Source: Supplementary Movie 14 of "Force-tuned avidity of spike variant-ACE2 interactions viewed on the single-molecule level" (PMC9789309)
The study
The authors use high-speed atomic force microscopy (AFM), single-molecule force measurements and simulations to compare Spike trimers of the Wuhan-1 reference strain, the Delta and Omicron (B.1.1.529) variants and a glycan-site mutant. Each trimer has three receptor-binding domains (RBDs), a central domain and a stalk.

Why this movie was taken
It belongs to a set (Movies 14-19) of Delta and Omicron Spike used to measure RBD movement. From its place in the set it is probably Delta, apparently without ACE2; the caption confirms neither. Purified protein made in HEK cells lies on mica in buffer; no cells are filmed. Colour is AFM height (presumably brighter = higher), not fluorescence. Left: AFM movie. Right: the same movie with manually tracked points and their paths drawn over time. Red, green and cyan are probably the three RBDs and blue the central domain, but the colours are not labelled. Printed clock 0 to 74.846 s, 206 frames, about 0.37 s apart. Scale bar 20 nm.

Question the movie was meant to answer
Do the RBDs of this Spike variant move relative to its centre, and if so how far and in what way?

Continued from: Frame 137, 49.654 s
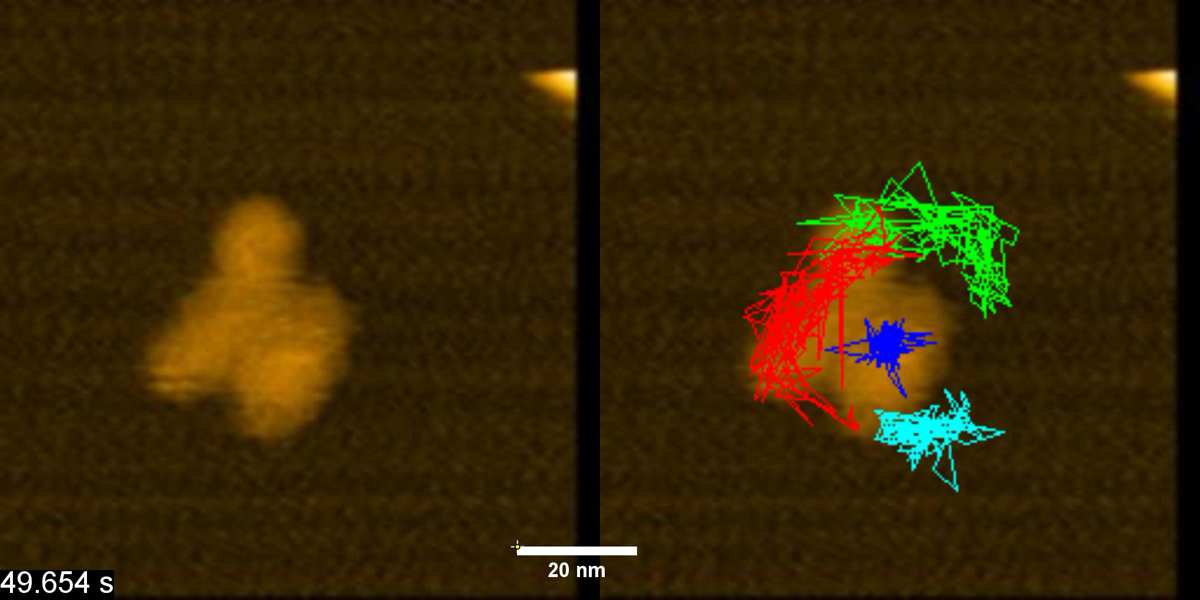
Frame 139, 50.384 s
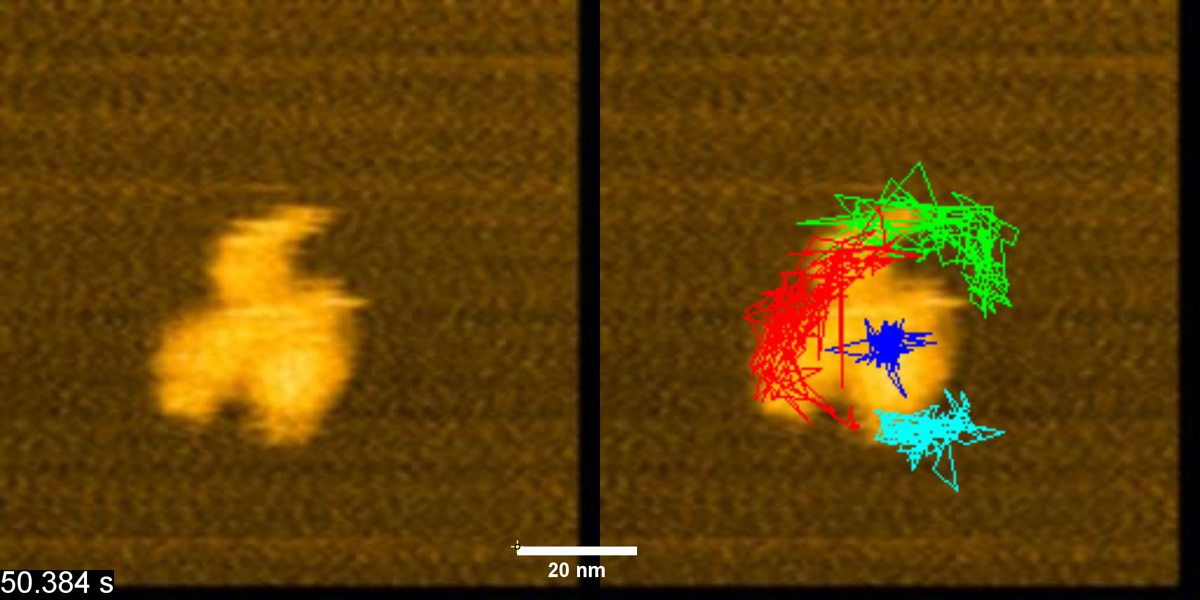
The trimer's upper arm destabilises again, and this time it appears to bend partway along its length instead of swinging as a unit. Its rounded knob first broadens and sits slightly lower at 50.0 s. By 50.4 s it has become a streaked hook whose tip leans about 10 nm away from the ranging arm while its lower half keeps its place. The outer domain probably lost a mica contact and pivoted on a flexible connection. Because the arm is scanned line by line, though, a fast sideways swing during the scan, or tip drag, could draw the same hook.

The ranging arm does the reverse, exchanging its frayed point for a smooth, blunt lobe by 50.0 s, then turning a few nanometres further toward the third arm, so the two mobile arms again act independently. A short streak recurs on the flank below the upper arm, perhaps a loose domain there. The third arm stays short and the core holds.

The trimer regains its height contrast once the tall neighbour leaves the scan, supporting the rescaling explanation for its dimming.

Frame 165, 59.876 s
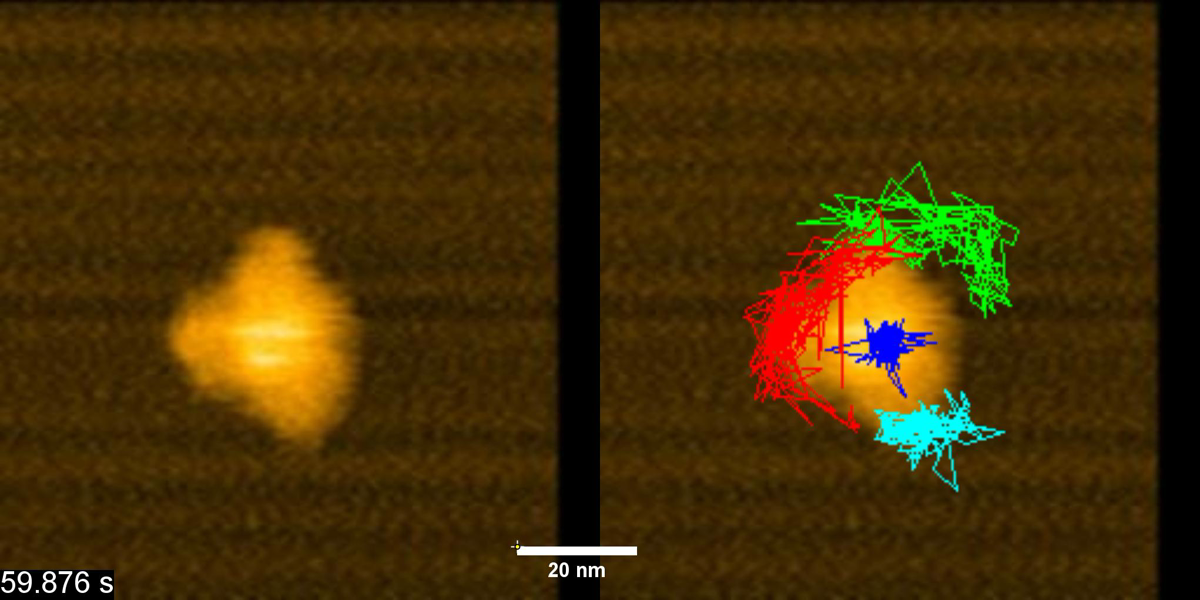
The trimer gathers its arms around the core, giving a more compact form than the open chain seen earlier, but only after both arms flick back and forth. The upper arm's hook has gone by the next scan at 50.7 s, when the arm leans instead toward the ranging arm as an upright knob; it frays at 52.2 s and stretches sideways once more at 52.6 s. The ranging arm turns up by 51.1 s, is down again by 51.8 s and at 53.3 s, then turns toward the upper arm by 53.7 s and largely stays there. The upper arm is again a lobe on a narrow waist at 55.1 s, then sinks into the body by 55.9-56.6 s, leaving a short cone. The footprint shrinks by roughly a quarter.

As the arm retracts, the core gains a high peak that persists, with fluctuations, to 59.9 s. It stands clearly above the visible part of a neighbouring particle in the same scan at 56.6 s, so rescaling alone is unlikely. Domains are probably stacking onto the centre instead of spreading over mica, but S2 or stalk standing higher, or changing tip force, could also raise it. An RBD rising "up" is possible but unresolved.

The ranging arm still varies, from point to small knob to blunt lobe, while the third arm keeps its sector. Both mobile arms mostly revisit explored ground, suggesting flexible tethers with limited reach.

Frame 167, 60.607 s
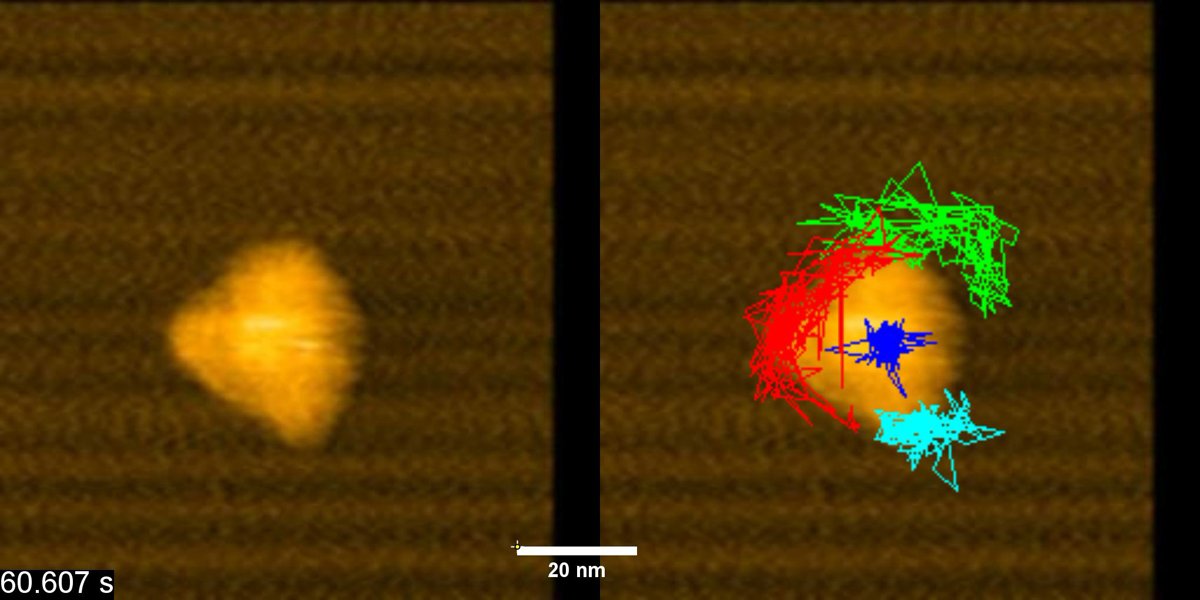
The trimer compacts further by absorbing its upper arm into the body. The arm first broadens and leans about 3 nm away from the ranging arm at 60.2 s, without shortening. By 60.6 s it has drawn in by roughly 2 nm, and the notch between it and the ranging arm has filled, leaving a smooth, nearly triangular particle. Its outer domain has probably settled against the core and the base of the ranging arm. A quick lateral swing averaged across scan lines could also smooth the outline.

The core's high region broadens at 60.2 s, then breaks into two weaker, narrow streaks as the arm shortens. Arm retraction therefore does not always build a central peak, which weakens my stacking explanation: domains may instead be spreading sideways, or tip force may be changing. Persistent RBD "up" opening gains no support. The ranging arm becomes slightly more pointed, but its tip and the third arm essentially hold their positions, so this is local rearrangement rather than whole-trimer rotation.

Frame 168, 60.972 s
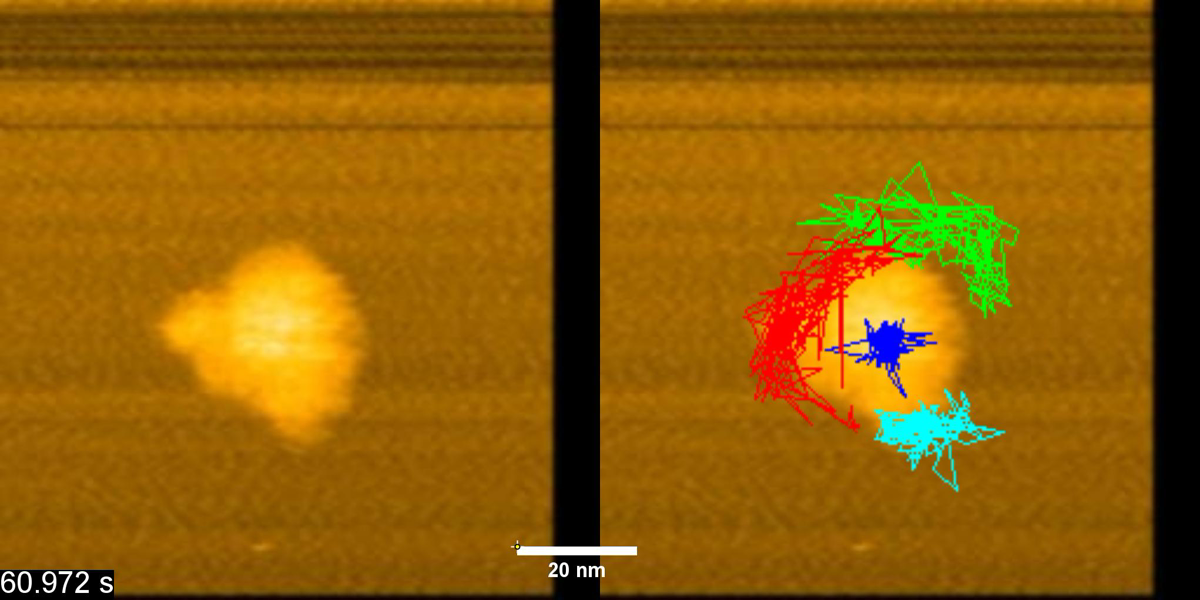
The trimer's smooth triangular form lasts only about one scan: the ranging arm separates from the body again, while the upper arm stays drawn in. The ranging arm narrows into a small knob on a broader base, its tip reaching about 1-2 nm farther out in nearly the same direction, and the notch between it and the upper arm reopens. This is probably a slight re-extension or rearrangement of folded domains at the arm's base, not a swing; fast motion between scan lines could also carve the notch. My earlier idea that the upper arm's outer domain had settled against that base now looks too strong, since any such contact was brief.

The third arm tapers a little more but keeps its sector. The core's two weak streaks become one broader high area, but the mica brightens at the same time, so a height offset contributes and RBD "up" opening remains unsupported.

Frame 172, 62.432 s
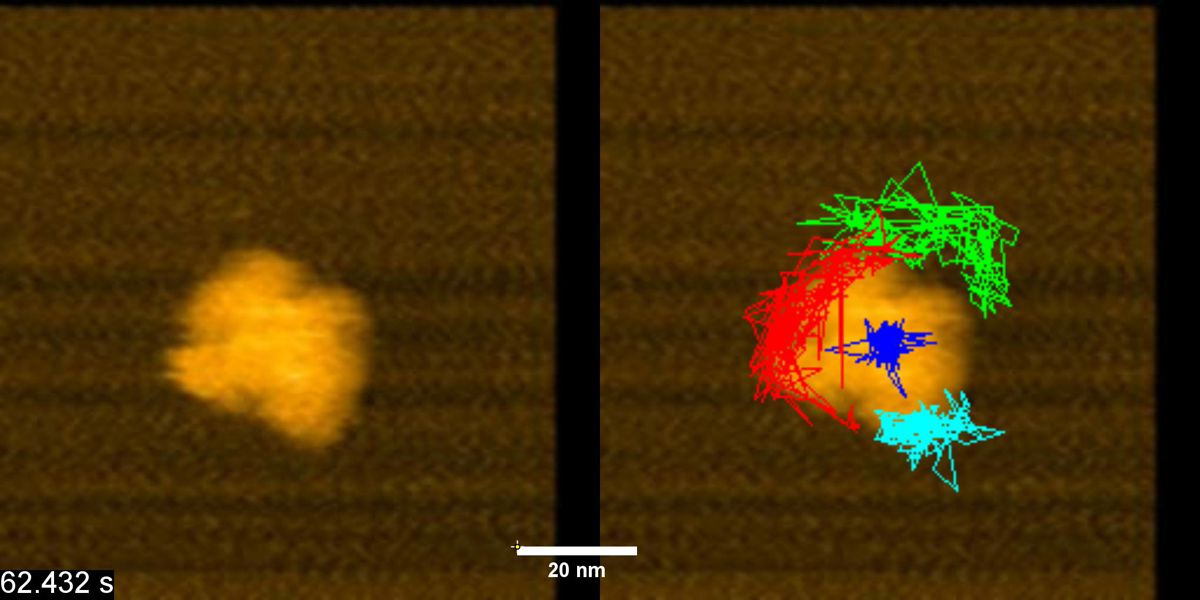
The trimer lowers its central peak and spreads into more lobes, after both mobile arms swing out and back. By 61.3 s the upper arm leans about 5 nm away from the ranging arm, which turns a similar distance toward the third arm as a blunt lobe. The ranging arm swings back as a frayed point by 61.7 s. At 62.1 s the upper arm leans back and streaks appear along its flank facing the ranging arm, probably a loosely held domain moving between scan lines; tip drag could add to this.

By 62.4 s the upper arm is a broad lobe on that side, leaving a notch and an untracked shoulder on its other flank, perhaps NTD or another part of S1. The ranging arm's tip sits about 6 nm nearer the third arm, whose own tip shifts only slightly. The core's bright peak fades although the mica looks as dark as at 61.7 s, which supports sideways spreading of domains over a simple offset, though tip force may contribute. RBD up/down state remains unresolved.

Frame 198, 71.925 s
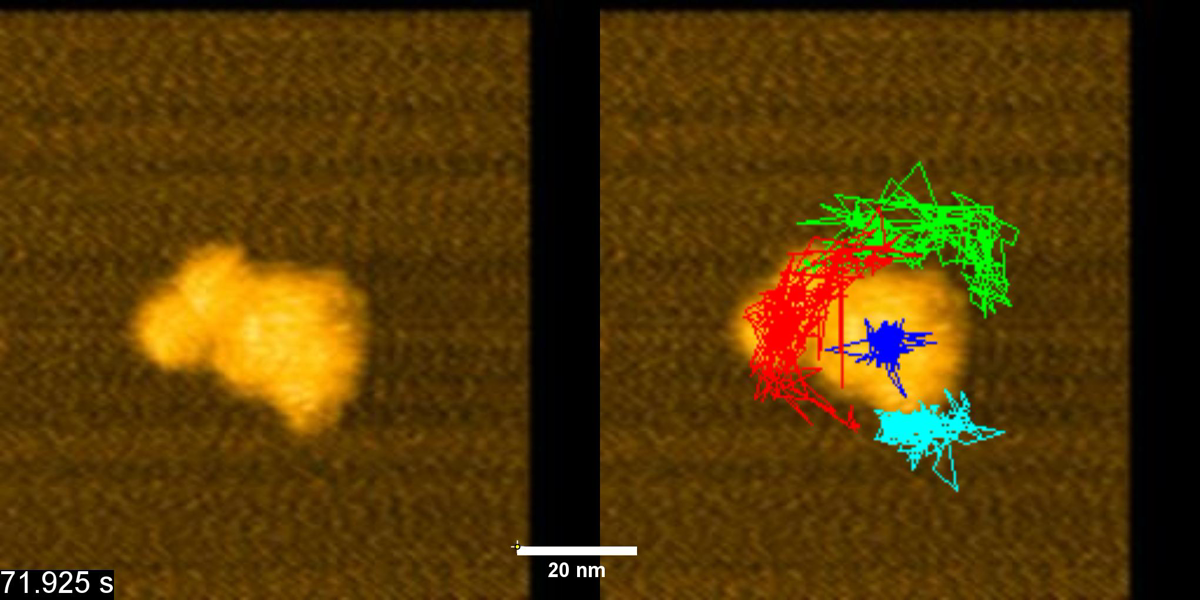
The trimer's ranging and upper arms meet, part and pair again beside the core. At 62.8 s the ranging arm has drawn into the body, then it reappears and swings toward the upper arm, about 50° from its 62.4 s direction by 63.9 s, before turning roughly halfway back as a rounded knob by 65.7 s. At 66.1-66.8 s only one broad lobe shows on that side, so the two arms probably lie together. The ranging arm is separate again at 67.2 s, joins a two-lobed unit set off by a groove at 67.9 s, and stands out as a knob on a narrow neck at 68.6 s, reaching about 3 nm farther than at the start. The upper arm's knob-on-neck form is therefore not unique, which favours a flexible connection present in more than one protomer.

The upper arm frays at 67.2-68.6 s, probably moving between scan lines. From about 70.1 s the two arms again look like one unit beyond a groove, still so at 71.9 s. This may be S1 domains of neighbouring protomers in temporary contact, though the tip cannot resolve binding from simple proximity. The core and third arm hold their places.

The core's brief peak at 68.3-68.6 s rises far more than the mica brightens, so an offset alone does not explain it; tip force or an upright S2 or stalk could, and RBD "up" opening remains unresolved.

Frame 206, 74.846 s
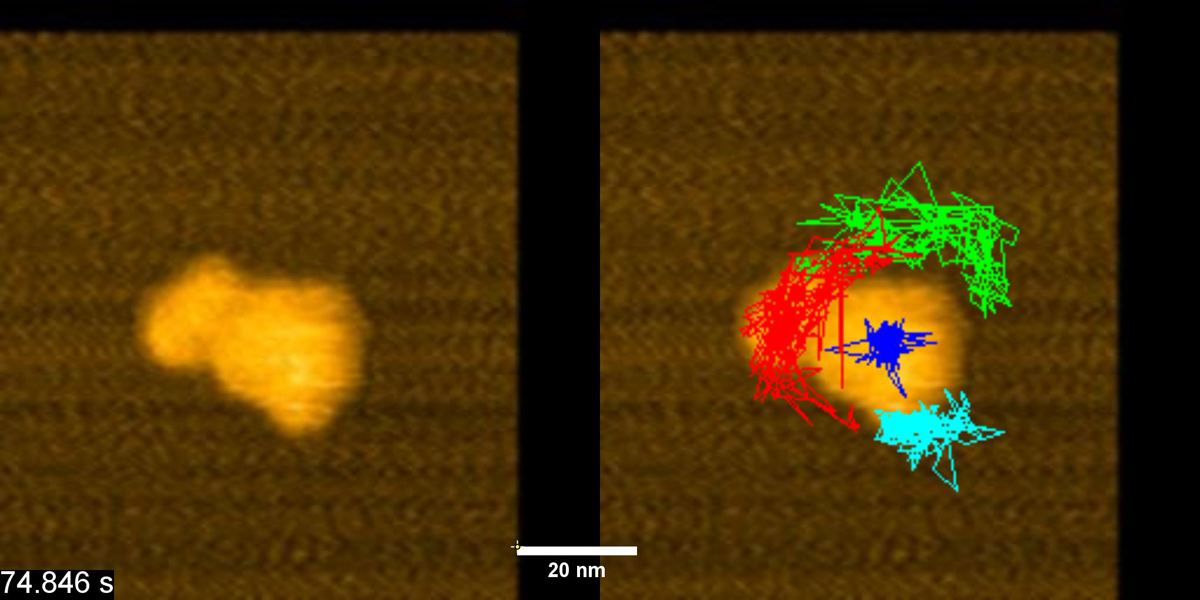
The trimer's ranging and upper arms stay together for the last 3 s, about eight scans, so the pairing that formed around 70.1 s has now lasted nearly 5 s, longer than their contact at 67.9 s. The unit's two lobes smooth into one, separate slightly at 73.0 s, then round off by 74.8 s while staying beside the core. The groove becomes shallower but the waist remains. Two S1 portions, perhaps sharing mica contacts, probably rest side by side. Two domains of one protomer would look much the same, with the other arm folded into the core. The third arm keeps its sector, and the core's brief peak at 74.5 s fades, so RBD "up" opening stays unsupported.

Over the whole movie, the ranging and upper arms sweep wide, overlapping arcs around the core, while the third arm stays confined. This molecule's arms therefore do move relative to its centre, mainly sideways, unequally and reversibly. Adsorption, tip force and whole-particle shifts contribute to those distances, so they cannot be read as pure RBD hinge motion.

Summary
Spike is a trimer whose RBDs hinge on a central core. On virions, known RBD opening exposes the ACE2-binding surface. Here one trimer, probably Delta, lies open on mica, with three tracked arms about 18 nm from the core at 0 s. The ranging arm turns about a quarter-circle toward the upper arm by 13.9 s, stays there for about 12 s, then swings back by 26.7 s. The upper arm swings repeatedly, once by about 65° in a single scan at 35.4 s, and extends into a chain of lobes at 32.9, 41.3 and 45.3 s, its tracked tip reaching 32 nm at 41.3 s and shortening after each. The third arm shifts modestly and otherwise keeps its sector. The trimer becomes more compact from about 53 s and is nearly triangular at 60.6 s. From about 70.1 to 74.8 s, two lobes, probably the ranging and upper arms, rest together beside the core. Blurred episodes between settled shapes suggest flexible domains that lose and regain mica contacts, although tip force could also move them.

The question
Partly. The tracked arms move relative to the core, mainly sideways, unequally and reversibly. By the end, the tracks span about 30 by 37 nm for the ranging arm, 37 by 26 nm for the upper arm and 22 by 17 nm for the third. The core's track spans 18 by 13 nm but mostly stays within a few nanometres, so the third arm's own motion is small. Its largest sideways jumps, at 5.1 and 37.6 s, follow image realignment. Frames at 0, 23.4, 41.3 and 60.6 s show the changing arrangement. Later work with this kind of assay reports similar arc-like RBD motion, with tips 10-40 nm from the centre of Wuhan-1 Spike, and regards the amplitudes on mica as an upper bound [PMC13528683]. The spans here include whole-particle shifts, tracking uncertainty and possible tip drag. Arm identity is inferred, so they are not pure RBD hinge distances, and up/down switching is unresolved. One molecule cannot establish a variant difference.

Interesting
First, three chemically similar protomers behave unequally: the third arm stays confined while the others sweep arcs. In Movie 15 of the same set one arm also sweeps widely while the other two stay within about 11 nm, so inequality is not peculiar to this molecule. Local mica attachment probably pins the quiet arms, although a different conformation is possible. The inequality is clear, its cause uncertain. Filming many trimers on mica and on lipid-anchored supports would test this.

Second, the upper arm's chain-like extension recurs and reverses (32.9, 41.3, 45.3 s), and the ranging arm forms a knob on a neck at 68.6 s. RBD and NTD may separate on a flexible linker, but a loosened protomer could look similar: soluble Spike trimers can switch reversibly to a form with loosely associated protomers [PMC10543594]. I have moderate confidence in the extension, low in its identity. Domain-specific Fabs and disulfide-locked closed Spike would help.

Third, arms alternate between fast streaking and seconds-long dwells, including the ranging arm's 12 s stay. This could reflect temporary mica contacts or metastable domain packing. I am moderately confident in the dwells, less in their cause. Measuring dwell times while varying tip force, scan speed and salt could separate these.

